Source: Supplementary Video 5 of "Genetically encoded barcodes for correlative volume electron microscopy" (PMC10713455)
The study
The authors build EMcapsulins, genetically encoded protein nanospheres that carry metal-binding domains inside so they can be seen by electron microscopy. Some versions are also fluorescent and carry a binder on their surface, so that they can be directed to tagged proteins in living cells.

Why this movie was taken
It is part of the live-imaging tests in mouse oocytes (about 75 µm wide, arrested in prophase, with a centred nucleus). The oocyte was microinjected with mRNA for eUnaG-1M-Qt anti-mCherry (224 ng/µl), a green EMcapsulin with an anti-mCherry intrabody, and for mCherry-Myo5b, used to label vesicles; imaging began after about 3 h of expression. The printed caption names mCherry-RAB11A mRNA in one place, but the colour key and frame labels say mCherry-Myo5b. Airyscan time lapse. Left: EMcapsulin (green); middle: mCherry-Myo5b (magenta); right: merge. The clock runs from 0.0 to 10.0 min over 44 frames, about 14 s apart. No scale bar.

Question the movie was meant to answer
Where are the green EMcapsulin and mCherry-Myo5b signals in the oocyte, how do they relate to each other, and how do they behave over time?

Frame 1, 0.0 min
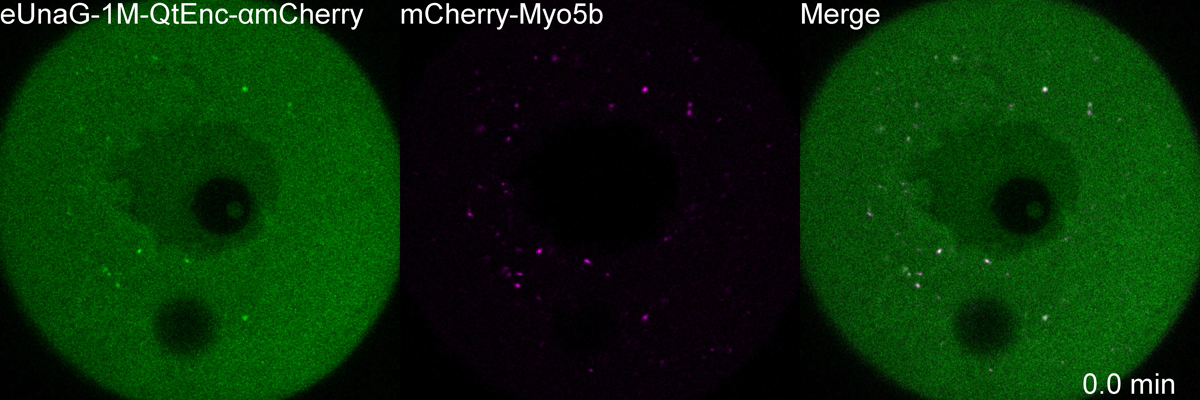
This mouse oocyte is arrested in prophase, its large nucleus still intact and central, with a compact nucleolus that excludes EMcapsulin except in a small inner pocket, probably a nucleolar cavity. Work in other mouse oocytes shows that myosin Vb, an actin motor, moves RAB11A-positive vesicles, which also carry actin nucleators and so help build the cytoplasmic actin network they travel on [PMC5021521, PMC5187413]. Long-range transport toward the cortex is described for metaphase; in prophase the same motor mainly stirs the vesicles in active diffusion, which helps centre the nucleus [PMC5021521, PMC7054987]. Here mCherry-Myo5b should mark such vesicles, and the EMcapsulin's surface intrabody should dock the nanospheres onto them. The movie tests whether that docking happens and lasts while vesicles move.

At the start, after about 3 h of expression, Myo5b is already concentrated in discrete cytoplasmic puncta, many around the nucleus, and is absent from the nucleus. The brightest puncta also carry EMcapsulin, so recruitment preceded imaging. Most EMcapsulin signal nevertheless fills the cytosol, suggesting that capsids outnumber Myo5b sites. The nucleoplasm holds about 70% of the cytosolic signal, against about 20% for the nucleolus inside it, so out-of-focus light probably explains only a small part. Assembled Qt shells are about 42 nm wide [PMC6668986], probably too large for nuclear pores, so unassembled fluorescent subunits may be entering. A round zone beside the nucleus largely lacks EMcapsulin, perhaps a vacuole or other large inclusion. One frame cannot show movement or co-transport.

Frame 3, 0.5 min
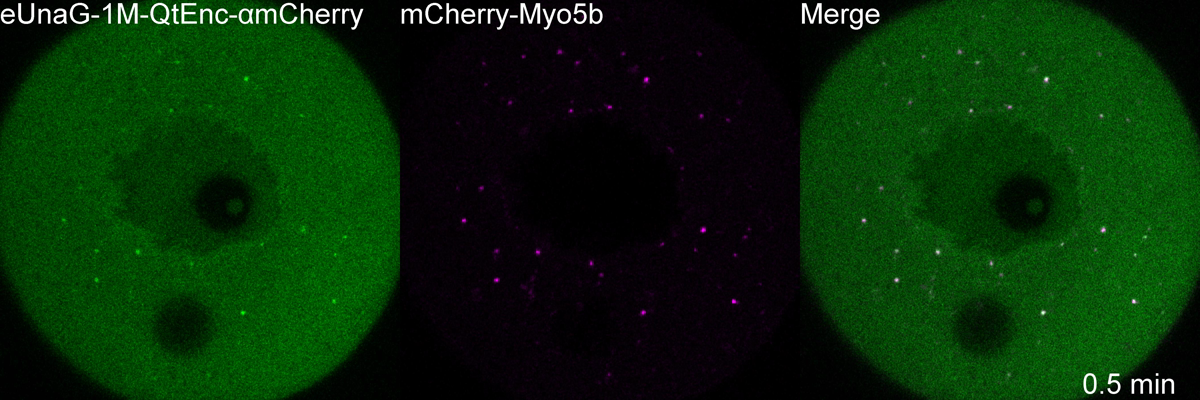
The Myo5b vesicles are moving while their EMcapsulin cargo stays with them, the first sign in this movie that docking survives transport. A bright double-labelled vesicle between nucleus and cortex shifts about 2.6 µm outward in the first 14 s, then about 1 µm partly back in the next; both its labels dim and recover, so it probably also moves in depth. Another beside the round inclusion creeps about 1 µm each step, while two at the nuclear edge move less than 1 µm. This mixture fits vesicles alternating between motor-driven runs and pauses on the actin network, though random agitation of the cytoplasm could contribute; there is no clear outward trend yet.

The group of vesicles between the nucleus and the cortex, to one side of the inclusion, rearranges too much for individual identities to be certain. Beside the nucleus on the nucleolus side, and farther out toward the cortex there, bright double-labelled puncta appear by 0.5 min. The inner one was already faint nearby at 0.2 min, so it probably came into focus rather than forming there.

The nuclear margin changes shape slightly while the nucleolus hardly moves. In other mouse oocytes, actin and myosin Vb activity is reported to jostle the nuclear envelope, so this may be the same process. Cytosolic EMcapsulin remains plentiful.

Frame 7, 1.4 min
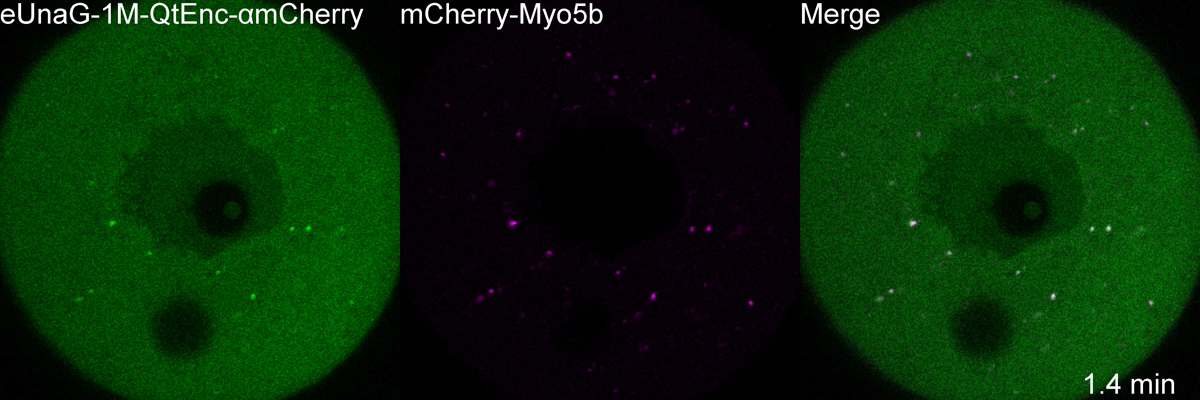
The oocyte's Myo5b vesicles are exchanging rapidly through the imaged slice, and the bright ones at each time point still carry EMcapsulin, so the docking reads as a stable property of the population even where individual vesicles cannot be followed. The bright vesicle beside the round inclusion is gone within 14 s, and the bright one between nucleus and cortex, on the side away from the inclusion, follows by 0.9 min; they probably moved out of focus, since both labels vanish together. By 1.4 min other double-labelled puncta occupy the cytoplasm around the nucleus, including a very bright one at the nuclear edge that may be a small cluster.

Two vesicles give clearer tracks. One in the outer cytoplasm creeps about 3 µm toward the cortex, then nearly stops, as a motor run ending in a pause would, though slow drift is possible. The other, beside the nucleus on the nucleolus side, stays almost still until 0.9 min, blurs in both labels at 1.2 and is sharp again by 1.4 within about 0.5 µm of its earlier place. It was therefore probably paused and only dipped out of focus, keeping its EMcapsulin throughout. Vesicles still surround the nucleus, so there is no collective outward shift yet. The nuclear margin keeps remodelling around a nearly stationary nucleolus.

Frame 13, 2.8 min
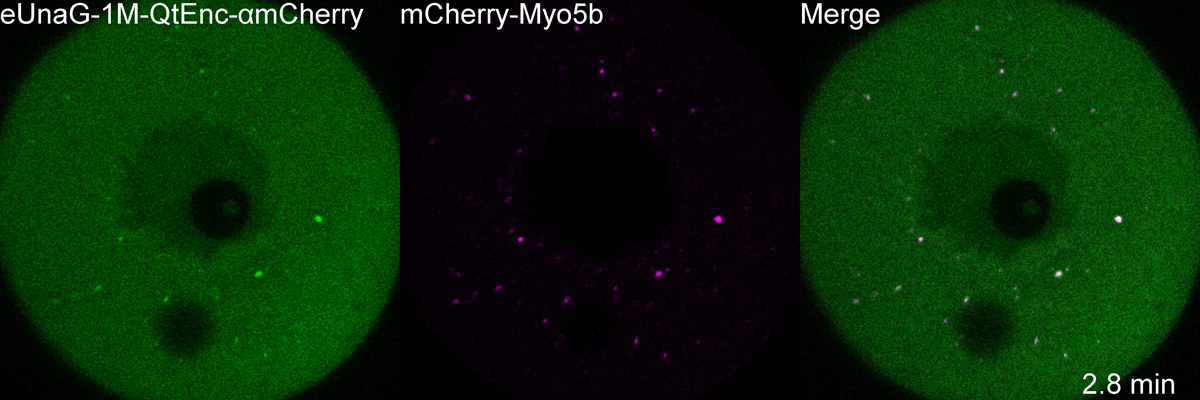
Some of the oocyte's Myo5b vesicles now gather into larger double-labelled foci, rather than only passing through the slice. Beside the nucleus on the nucleolus side, two puncta about 3 µm apart stay separate until 2.1 min, then lie about 2 µm apart at 2.3; from 2.6 min one compact, much brighter focus remains, strong in both Myo5b and EMcapsulin. It carries roughly 1.2 to 1.6 times the earlier sum of the two, so joining can account for most of it, with some movement into focus or extra vesicles. Between nucleus and inclusion, a loose group of several puncta tightens into one focus while shifting only about 1 to 2 µm. Clustering or fusion would explain both, perhaps aided by multivalent capsids bridging Myo5b on neighbouring vesicles, though the slice cannot separate these from close alignment in depth.

The bright spot on the opposite nuclear edge probably persists, creeping about 3 µm along the margin. It blurs briefly in both labels at 1.9 min and returns. By 2.8 min its Myo5b is still bright but its EMcapsulin has fallen by about half, which may reflect a slight focus difference between channels rather than loss of capsids. Vesicles still surround the nucleus without a collective outward shift, and cytosolic EMcapsulin remains abundant.

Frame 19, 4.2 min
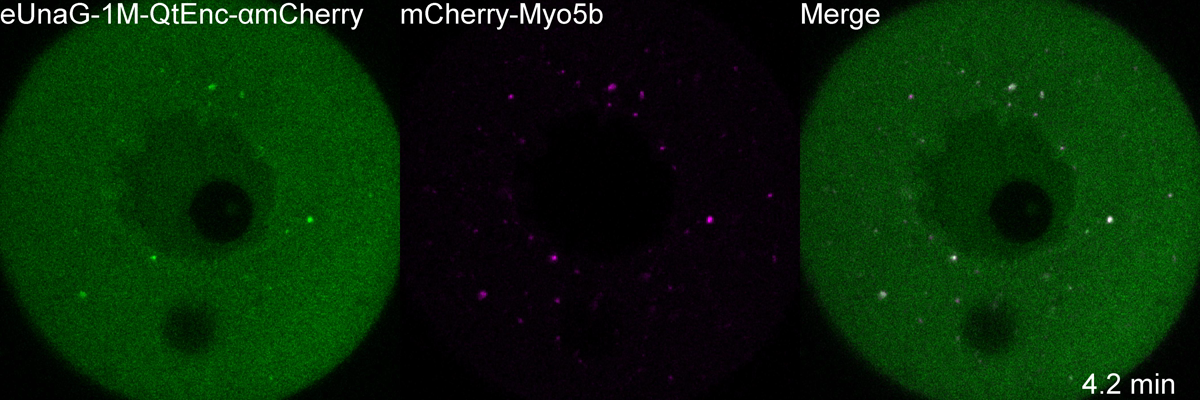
The oocyte's double-labelled foci persist for minutes while moving separately, which supports stable docking. The bright focus on the nucleolus side stays compact and wanders only about 2 to 3 µm over 1.4 min. That makes chance alignment in depth less likely as the origin of its brightening, though movement into focus still fits.

The focus between nucleus and inclusion instead blurs and fades almost in place in both labels from 3.7 min, probably as it leaves the section. Another, at the nearby nuclear edge, is sharp at 3.3 min, blurred until 3.7 and sharp again by 4.0, so disappearance need not mean disassembly or loss of cargo.

One double-labelled vesicle farther out travels about 5 µm toward the cortex between 3.5 and 4.2 min, slowing as it goes, as myosin Vb transport could produce. The population still shows no common outward shift. The nuclear margin becomes more scalloped; the nucleolar pocket fades, suggesting that the nucleus or focal plane also shifted in depth.

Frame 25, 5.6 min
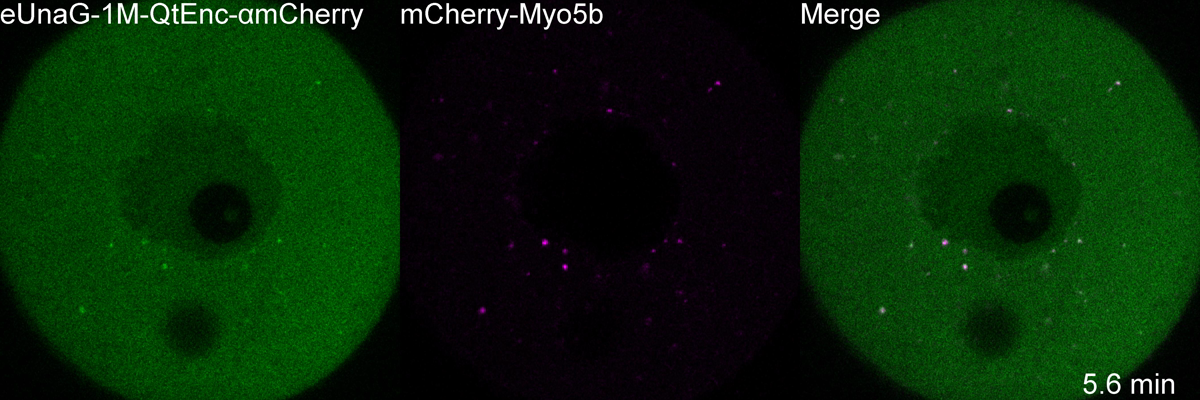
The oocyte's Myo5b vesicles keep turning over through the imaged slice, while those that can be tracked keep their EMcapsulin. The double-labelled vesicle that had run outward before 4.2 min now creeps only about 3 µm obliquely outward over the interval. Another, on the far side, moves about 3 µm outward between 4.9 and 5.4 min, then pauses. Both fit slow myosin-driven transport, though cytoplasmic drift could contribute.

The bright focus on the nucleolus side breaks up. At 4.7 min it shrinks as smaller double-labelled puncta appear around it, and the pieces together hold about as much of both labels as the whole did at 4.4. This points to separation of a loose cluster, so the earlier gathering was probably not full fusion; the pieces then leave the slice by 5.6. The focus between nucleus and inclusion, faded by 4.2, returns at 4.7 min within about 0.5 µm with nearly its former content of both labels, then blurs again from 5.1. It had probably moved in depth, still carrying its capsids.

Vesicles along the nuclear margin facing the inclusion shift only 1 to 2 µm after 4.9 min. The brightest there in Myo5b carries about half the usual EMcapsulin for its brightness in every frame from 4.7 to 5.6 while a neighbour is strong in both, so capsid loading may be unequal. Across the slice, bright puncta become fewer by 5.6 min although cytosolic Myo5b hardly falls, so fewer vesicles are in focus.

The nuclear margin looks smoother and the nucleolar pocket sharpens, consistent with another depth shift.

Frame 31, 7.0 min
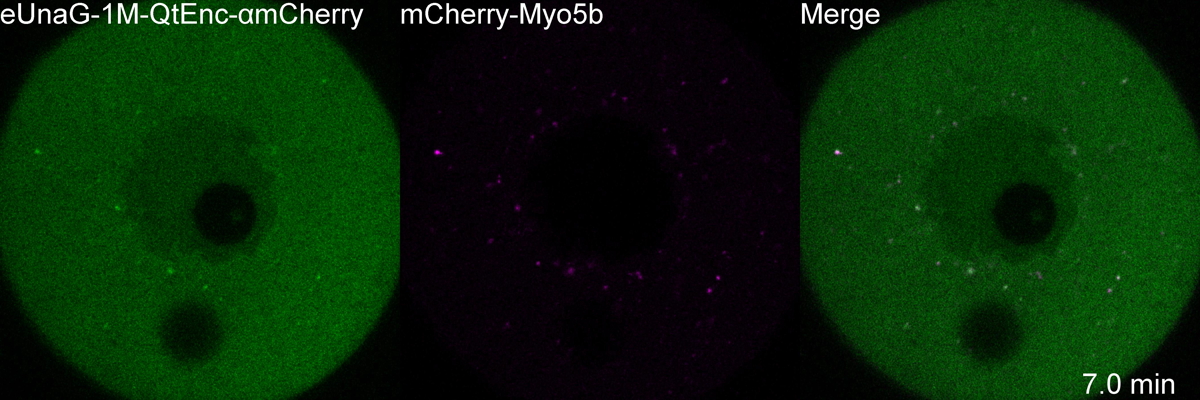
The oocyte's vesicles now spend much of their time paused, and several gain or lose signal almost in place, so much of the turnover probably reflects movement in depth. The blurred double-labelled spot between nucleus and inclusion sharpens again at 6.1 min, probably the same focus as at 4.7, stays within about 1 µm, and is gone by 6.8. Bright puncta drop across the whole section at 6.8 and partly recover by 7.0, which suggests a brief focus shift rather than vesicles vanishing together.

Its neighbour begins as a close pair of puncta at 6.1 to 6.3 min and is one compact spot by 6.5, without gaining total signal, so two vesicles may have come together or turned into line. It creeps about 1 µm by 6.8. At 7.0 its Myo5b is faint and diffuse while EMcapsulin remains a compact spot. Its EMcapsulin-to-Myo5b ratio swings about threefold between 6.5 and 7.0 min; capsid loading is unlikely to change so fast, so motion or focus differences between channel exposures probably skew single-frame ratios.

A far-side vesicle, probably the one that ran outward before 5.4 min, shifts only about 1 to 2 µm, as in a long pause. Another, near the cortex, moves about 2 µm along it after 6.5 min and keeps both labels. Many vesicles still ring the nucleus, with no collective outward shift.

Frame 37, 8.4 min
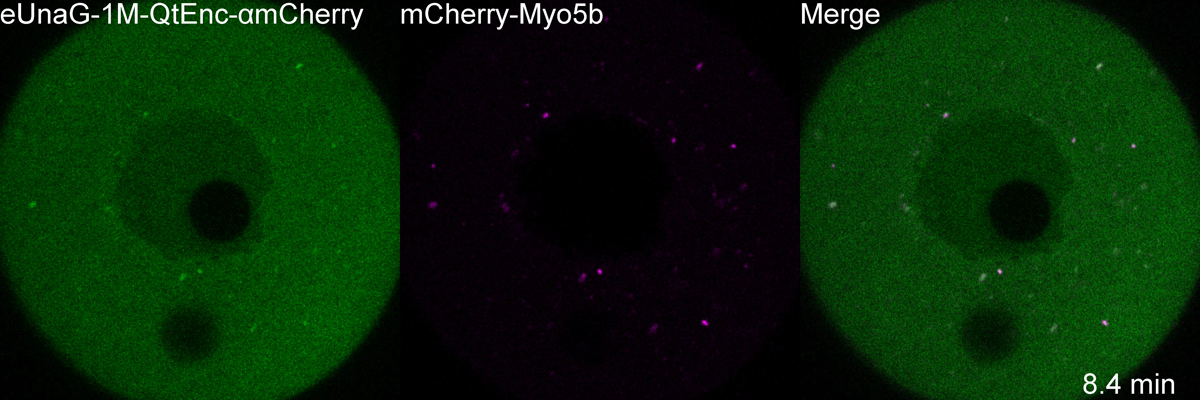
The oocyte's Myo5b vesicles show both motor-like runs and long pauses, and EMcapsulin persists through each. A bright double-labelled vesicle in the outer cytoplasm, on the side away from the nucleolus, barely moves until 7.5 min, then travels about 4 µm toward the cortex by 7.9. Its EMcapsulin is drawn out at 7.7, as if caught moving during the exposure, and both labels are still present at 7.9 before the vesicle blurs out at 8.2. This pause-then-run fits myosin Vb engaging actin, though one track cannot exclude drift.

Vesicles by the nucleus instead look tethered. One between nucleus and inclusion stays within about 1 µm from 7.7 min, and another holds at the nuclear edge from 7.5. A neighbour in the first region goes from mainly Myo5b at 7.5 min to mainly EMcapsulin by 7.9, again too fast to read as a change in loading.

Beside that nuclear-edge vesicle, cytoplasm dents the nuclear margin by about 2 µm from 7.2 to 7.7 min, and the dent fills by 8.4. Actin-driven pushing on the envelope, perhaps by vesicles gathered there, could cause it, but actin is not labelled and a fold passing through the slice would look similar.

The perinuclear ring looks sparser by 8.4 min. Because the nucleolar pocket also vanishes and the nuclear margin smooths, a depth shift may explain this better than collective outward transport.

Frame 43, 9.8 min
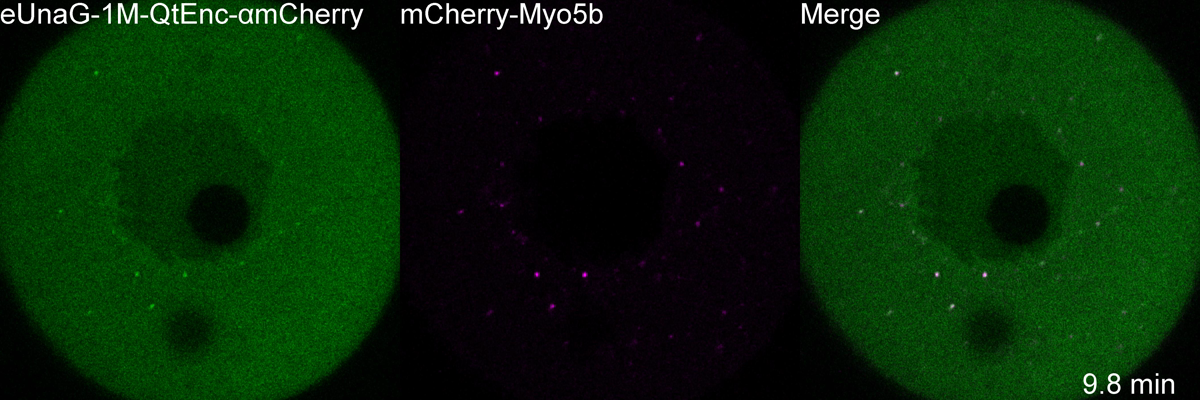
The oocyte's Myo5b vesicles keep both labels to the end of this interval, and several near the nucleus settle into another long pause. The pair between nucleus and inclusion is lost by 8.9 min. Two double-labelled vesicles near the nuclear edge and a third beside the inclusion are distinct by 9.3 min, and each then stays within about 1 to 1.5 µm. One of them sits within about 1 µm of a lost partner's place, so it may be the same vesicle back in focus. Tethering to the actin network or inactive motors could hold them there. Around 9.1 min puncta dim across the whole section and then recover, more likely a brief focus shift than synchronous vesicle behaviour.

A double-labelled vesicle in the outer cytoplasm is dim at 9.3 min, very bright at 9.6 about 1 µm away, and gone by 9.8, probably crossing the slice. Another bright one on the nucleolus side, strong in both labels at 9.6, probably travels 4 to 5 µm roughly parallel to the cortex between 9.3 and 9.8 min, so movement is not always outward.

Vesicles still surround the nucleus, so the sparser ring at 8.4 min was not lasting outward clearance. The nuclear margin is scalloped again while the nucleolar pocket stays absent, so depth alone may not explain its changing shape. Abundant cytosolic EMcapsulin still fits excess capsids over Myo5b sites.

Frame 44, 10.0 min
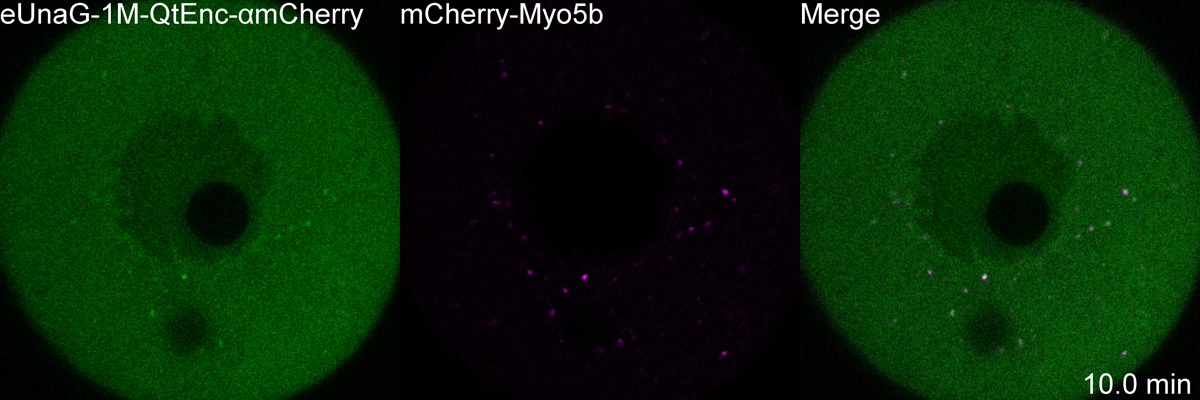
The oocyte's perinuclear vesicles loosen slightly from the pause noted by 9.8 min, but no new behaviour appears. Of that trio, the vesicle nearest the nucleolus stays within about 0.5 µm and keeps both labels. The other nuclear-edge vesicle shifts about 1 µm and dims sharply in both, while the one beside the inclusion creeps about 1 µm outward and weakens. The last two are probably leaving focus, so tethering here is at most temporary.

On the nucleolus side, a faint Myo5b vesicle brightens nearly in place, probably the one that had been moving parallel to the cortex, and another appears near the cortex. Neither shows much EMcapsulin, but channel timing and the bright cytosolic background make unequal loading uncertain. The nuclear margin stays scalloped, with fine clefts on several sides, so it is still being deformed or cut through folds.

Over ten minutes, EMcapsulin repeatedly accompanied Myo5b vesicles through runs and pauses, with excess capsids remaining cytosolic. Docking therefore did not abolish vesicle movement; this movie alone cannot say whether it slowed it. No net outward redistribution emerged.

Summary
In this prophase-arrested oocyte, mCherry-Myo5b marks vesicles that, in other mouse oocytes, carry RAB11A and move on an actin network they help build [PMC5021521, PMC5187413]. The EMcapsulin's anti-mCherry intrabody docks nanospheres onto them. Docking preceded imaging: at 0.0 min the brightest Myo5b puncta already carried EMcapsulin, while most EMcapsulin filled the cytosol, probably as excess capsids.

Vesicles then alternated short runs with long pauses. One moved about 2.6 µm within the first 14 s, another about 5 µm toward the cortex at 3.5 to 4.2 min, and another about 4 µm at 7.5 to 7.9 min, as myosin-driven transport could produce, though drift is possible. Several near the nucleus paused at 7.7 to 8.4 and 9.3 to 9.8 min. Two double-labelled foci gathered by 2.8 min. One broke into pieces at 4.7 min and was gone by 5.6; the other faded and returned almost in place at 4.7 and probably again at 6.1 min, so much turnover is movement in depth. At 10.0 min vesicles still surrounded the nucleus, without net outward redistribution. That fits the active diffusion described for prophase; long-range transport to the cortex is described at metaphase [PMC5021521].

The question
The movie answers clearly where the signals are, but only partly how they behave. Myo5b is concentrated in cytoplasmic puncta and absent from the nucleus; EMcapsulin fills the cytosol, is weaker in the nucleus, and is enriched on bright Myo5b puncta (0.0, 1.4, 5.6 and 8.4 min). EMcapsulin was detectable on essentially all of the brightest puncta but on only part of the faint ones, where cytosolic background may hide it. In the paper's companion oocyte with Myo5b but no EMcapsulin, puncta show almost no signal in this channel, so bleed-through does not explain the match. Both labels moved together through runs and pauses (3.5 to 4.2 and 7.5 to 7.9 min), showing that docking is compatible with movement. Bright puncta moved a little less per 14 s here than in that companion (median nearest match 0.9 against 1.15 µm), so modest slowing is possible, but one oocyte each cannot establish it. One slice every 14 s cannot show loading per vesicle, binding lifetime or long-range direction.

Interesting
First, the nuclear margin was irregular at 0.0 min, dented by about 2 µm beside a vesicle at 7.2 to 7.7 min, smooth at 8.4 min and scalloped again at 9.8 to 10.0 min, while the nucleolus shifted only about 2 µm in all. Actin-driven agitation could deform the envelope; moderate confidence, since focus also shifted. A scalloped nucleus also appears in the paper's oocyte with RAB11A in place of Myo5b, so it does not require added Myo5b. Imaging an envelope marker in 3D, with and without actin or myosin inhibition, would test it.

Second, the focus that broke up at 4.7 min divided into pieces that together held about as much of both labels as the whole had. Vesicles may therefore cluster reversibly, and multivalent capsids might crosslink them; moderate confidence for reversible clustering, low for crosslinking. Fast volumetric imaging of mCherry-Myo5b with a non-binding capsid, plus electron microscopy, would separate clustering, fusion and defocus.

Third, the nucleoplasm holds about 70% of the cytosolic EMcapsulin signal, while the nucleolus within it stays dark. Out-of-focus light should brighten both, so most of the nucleoplasmic signal is probably real. Assembled shells about 42 nm wide [PMC6668986] are unlikely to pass nuclear pores, so unassembled subunits are the likelier source. Electron microscopy of the nucleus, or photobleaching it and measuring recovery, would help test this.

